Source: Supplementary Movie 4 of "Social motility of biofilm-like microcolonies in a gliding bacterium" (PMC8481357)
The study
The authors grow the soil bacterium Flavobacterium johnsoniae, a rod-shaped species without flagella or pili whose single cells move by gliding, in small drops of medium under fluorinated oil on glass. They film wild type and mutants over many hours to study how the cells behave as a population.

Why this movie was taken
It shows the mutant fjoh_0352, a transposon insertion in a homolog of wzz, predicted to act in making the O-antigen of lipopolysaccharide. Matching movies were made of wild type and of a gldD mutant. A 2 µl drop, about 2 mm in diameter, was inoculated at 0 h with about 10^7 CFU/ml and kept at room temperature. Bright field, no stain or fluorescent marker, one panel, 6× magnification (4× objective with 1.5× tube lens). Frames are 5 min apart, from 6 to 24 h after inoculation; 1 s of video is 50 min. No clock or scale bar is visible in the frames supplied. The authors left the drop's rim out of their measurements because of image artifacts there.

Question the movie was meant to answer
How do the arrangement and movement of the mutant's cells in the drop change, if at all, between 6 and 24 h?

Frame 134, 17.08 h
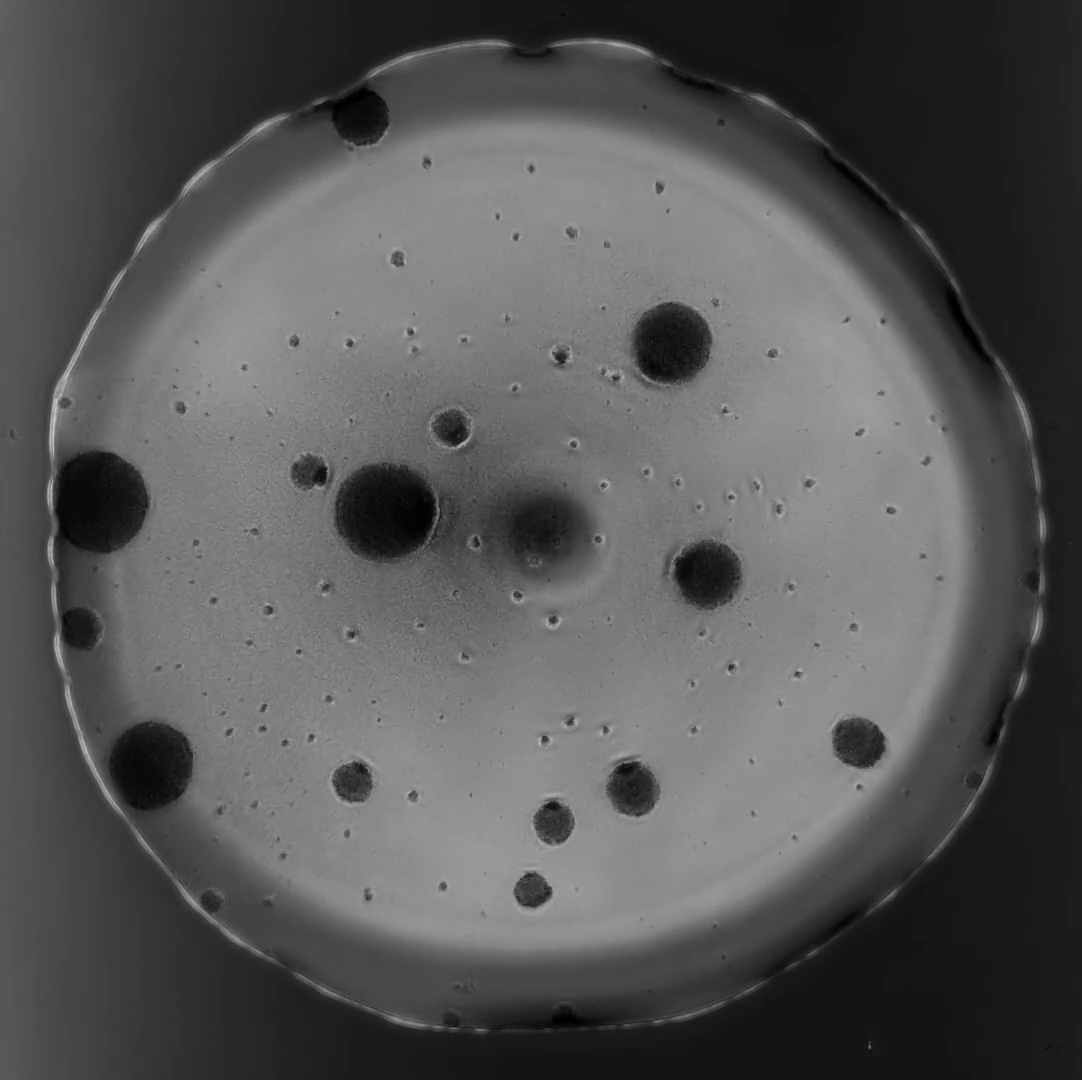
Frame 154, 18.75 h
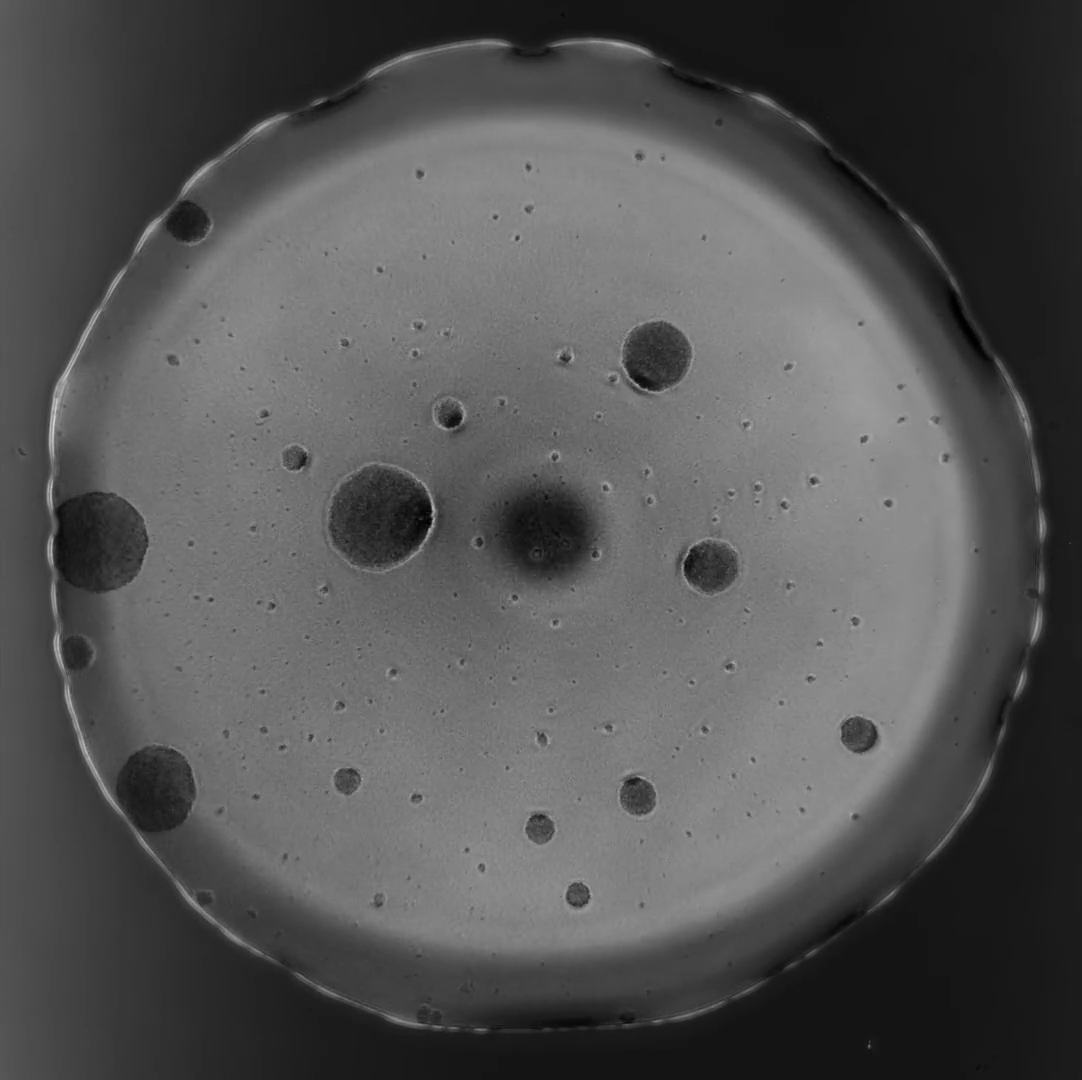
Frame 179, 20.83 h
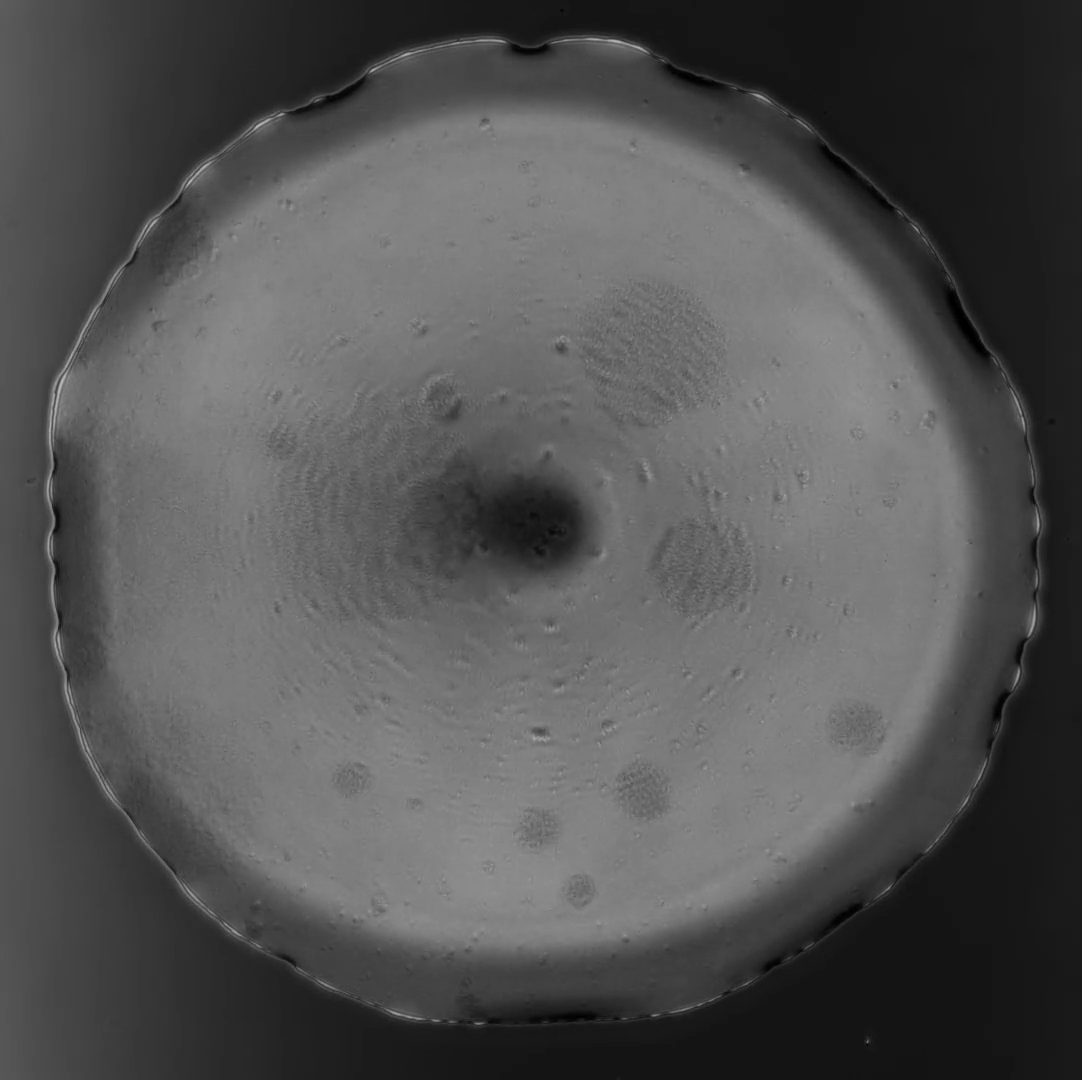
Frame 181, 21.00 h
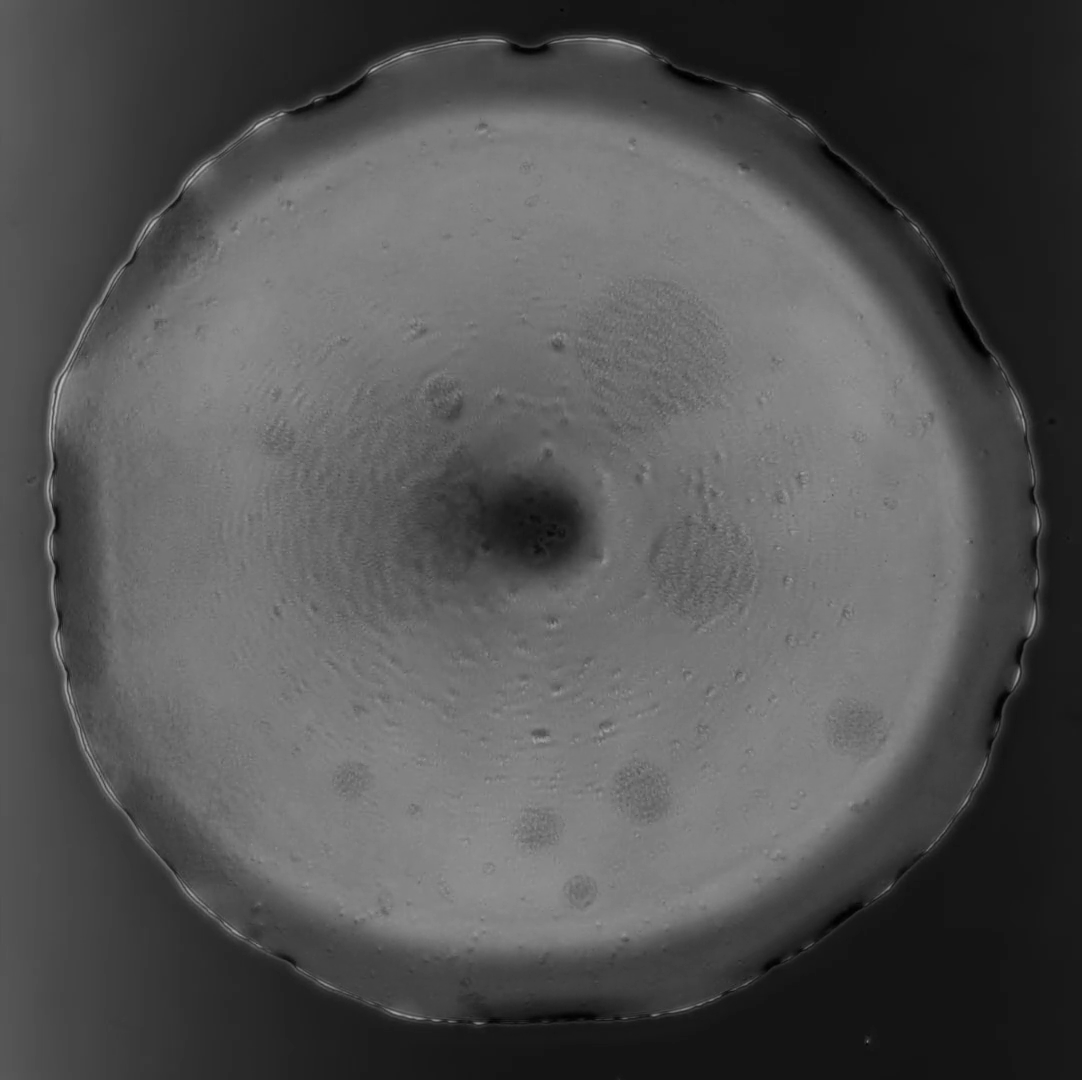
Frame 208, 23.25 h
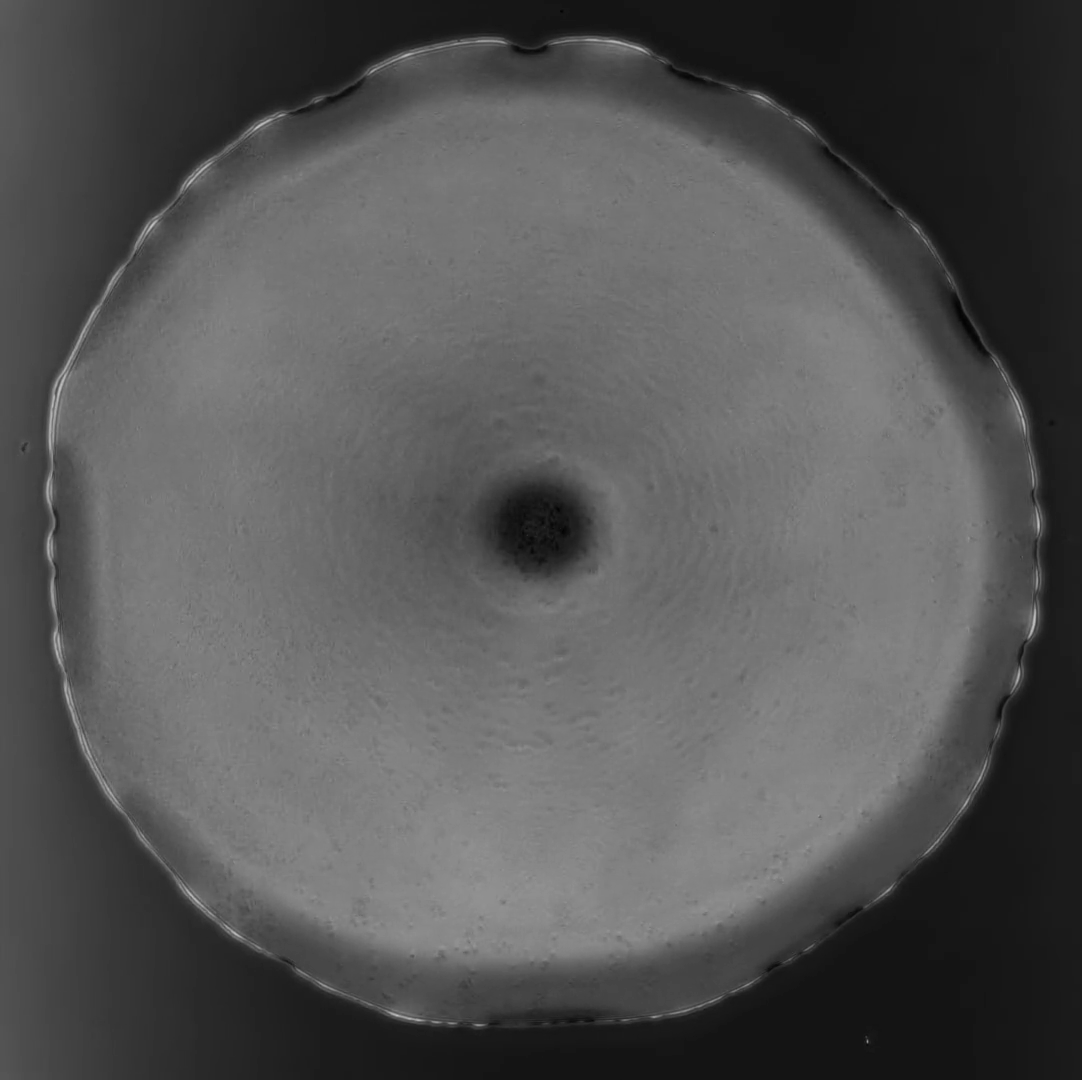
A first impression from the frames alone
Wavy bands appear within the loosening microcolonies. At 19.33 h and more clearly at 19.83 h, the patches contain wavy parallel bands a few tens of µm apart, while the floor just outside lacks comparable bands. The notes treat drop-wide concentric ripples as optical, but those become prominent later, from about 20.3 h. The early bands could be domains of aligned rods, lanes of collective gliding, wrinkles in a cell or matrix sheet, or cracks as cohesion fails. Caution: in the left patch the bands run mostly around the drop centre, the direction in which the drop's optics could stretch random grain.

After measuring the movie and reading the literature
Bands in loosening microcolonies probably come from drop optics
As the bacterial clumps loosen, wavy bands appear inside them; in most clumps measured in four drops the bands circle the centre of the drop, and in one drop they later turn to point at the centre, so their direction probably comes from light passing through the curved drop and not from how the cells are arranged.

What could not be tested comes first: no movie has a focus series or a flat chamber, so the optical cause is inferred from geometry.

The bands exist. When the mutant's large microcolonies loosen, from about 19.1 h, wavy stripes roughly 20-50 µm apart appear in the left, upper-right and right patches and fade within about two hours. The first reader was also right that the surrounding floor shows little of this at the start (0.01-0.07 at frames 158-161), though the floor becomes streaked soon after (0.26 at frame 167, 0.39 at 173).

Do they reflect cell arrangement? Stripes made within a microcolony should follow that microcolony. These follow the drop. In the main movie 6 of 6, 6 of 6, 8 of 8 and 6 of 7 patches at frames 158, 161, 164 and 167 lie within 30° of the circle round the drop centre. So do 18 of 19 wild-type patches at frame 200 and 10 of 10 in the mutant with CCCP at three frames. CCCP inhibits gliding, perhaps incompletely in this mutant, so that drop counts only mildly against gliding lanes.

The strongest evidence is that the preferred direction turns. In wild type with CCCP, 13 of 18 fixed regions changed from tangential to radial. In wild type without drug at frame 190, 15 of 20 patches are radial at fine scale while 15 of 20 are tangential at coarse scale. A curved drop that focuses differently along and across the radius would do this; one cell arrangement would not easily do so.

The evidence is not uniform. Only 5 of 9 and 4 of 8 main-movie patches are tangential at frames 170 and 173. Floors in both CCCP drops are not tangentially streaked, even when their patches are. So one distortion acting equally everywhere is excluded. Height above the glass could explain the difference, as microcolonies are tall, but this is untested. A drop-wide flow or gradient that really arranges cells round the centre is therefore not excluded; I give real cellular order about 7%.

The grain itself is real: rescaling it by 1.12-1.20 matches it 20 min later in three patches, so it is carried outward as patches expand.

The paper reports dispersal, and warns of artefacts only at the drop edge. I found no mention of bands in the passages searched, in Figs 1-4 or in Supplementary Figs 1-3. The nearest paper opened on cause treats edge darkening in sessile drops. I score the bands as a probable optical artefact, useful mainly as a warning against reading cell alignment from these four drops at low magnification.

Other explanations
Drop-wide flow or chemical gradient physically aligning cells around the centre (about 5%): would also give tangential bands, and fits the floor-patch mismatch. Against: opposite orientation of fine and coarse grain in the same frames, and the flip in 13 of 18 regions. Not excluded without a flat chamber. | Domains of aligned rods set within each patch (3%): gives no reason to follow the drop centre; Supplementary Fig. 1 reports less alignment late, but its plotted times are 7, 12 and 75 h, none at 19-20 h. | Lanes of collective gliding (1%): bands occur with CCCP, though the paper says inhibition may be incomplete in fjoh_0352, so this alone is not decisive; bands are carried with expansion and do not travel through the patch. | Wrinkles of a cell or matrix sheet, or cracks (3% together): should follow each patch's own centre or rim, not the drop's. | Noise or compression: features persist over 20 min when rescaled, so not the main cause; a contribution to fine grain is untested.

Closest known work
PMC8481357 (source; opened by passages and figures): same movies; reports dispersal and edge artefacts; no interior bands in what was read. PMC12417753 (opened by passages): nearest for cause; refraction at the curved surface of sessile microdrops makes dark zones at the drop edge, worse at high contact angle. Same: curved-drop optics misleads microscopy. Different: edge darkening, not directional streaking of texture. What remains is a caution specific to these movies. PMC7918930, PMC8269157, PMC7807042 (search openings only, not opened): F. johnsoniae colonies spreading on agar, a different geometry.

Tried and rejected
First orientation run used a drop centre 80 px off; its deviations are void. Two segmentations failed (a check no output; a check mostly none). Results rest on checks. My first draft called the reader's floor statement wrong; a check shows it was right at onset, so that is withdrawn.

Results against or weak: main frames 170 and 173 (5 of 9, 4 of 8 tangential); WT before dispersal weak (R 0.29-0.37 at frames 90-130); main patches already tangential at frame 120 (7 of 7 within 30°), so the order predates visible bands; WT frame 181 only 11 of 17; WT+CCCP frame 5 only 13 of 23; floors in the CCCP movies not tangential. Patch numbers vary by a few between runs because segmentation is imperfect on fading patches. Floor control for rescaling was weak in two of three 20-min pairs (r 0.24 and 0.31) and gave best scale 1.02 in the third (r 0.51).

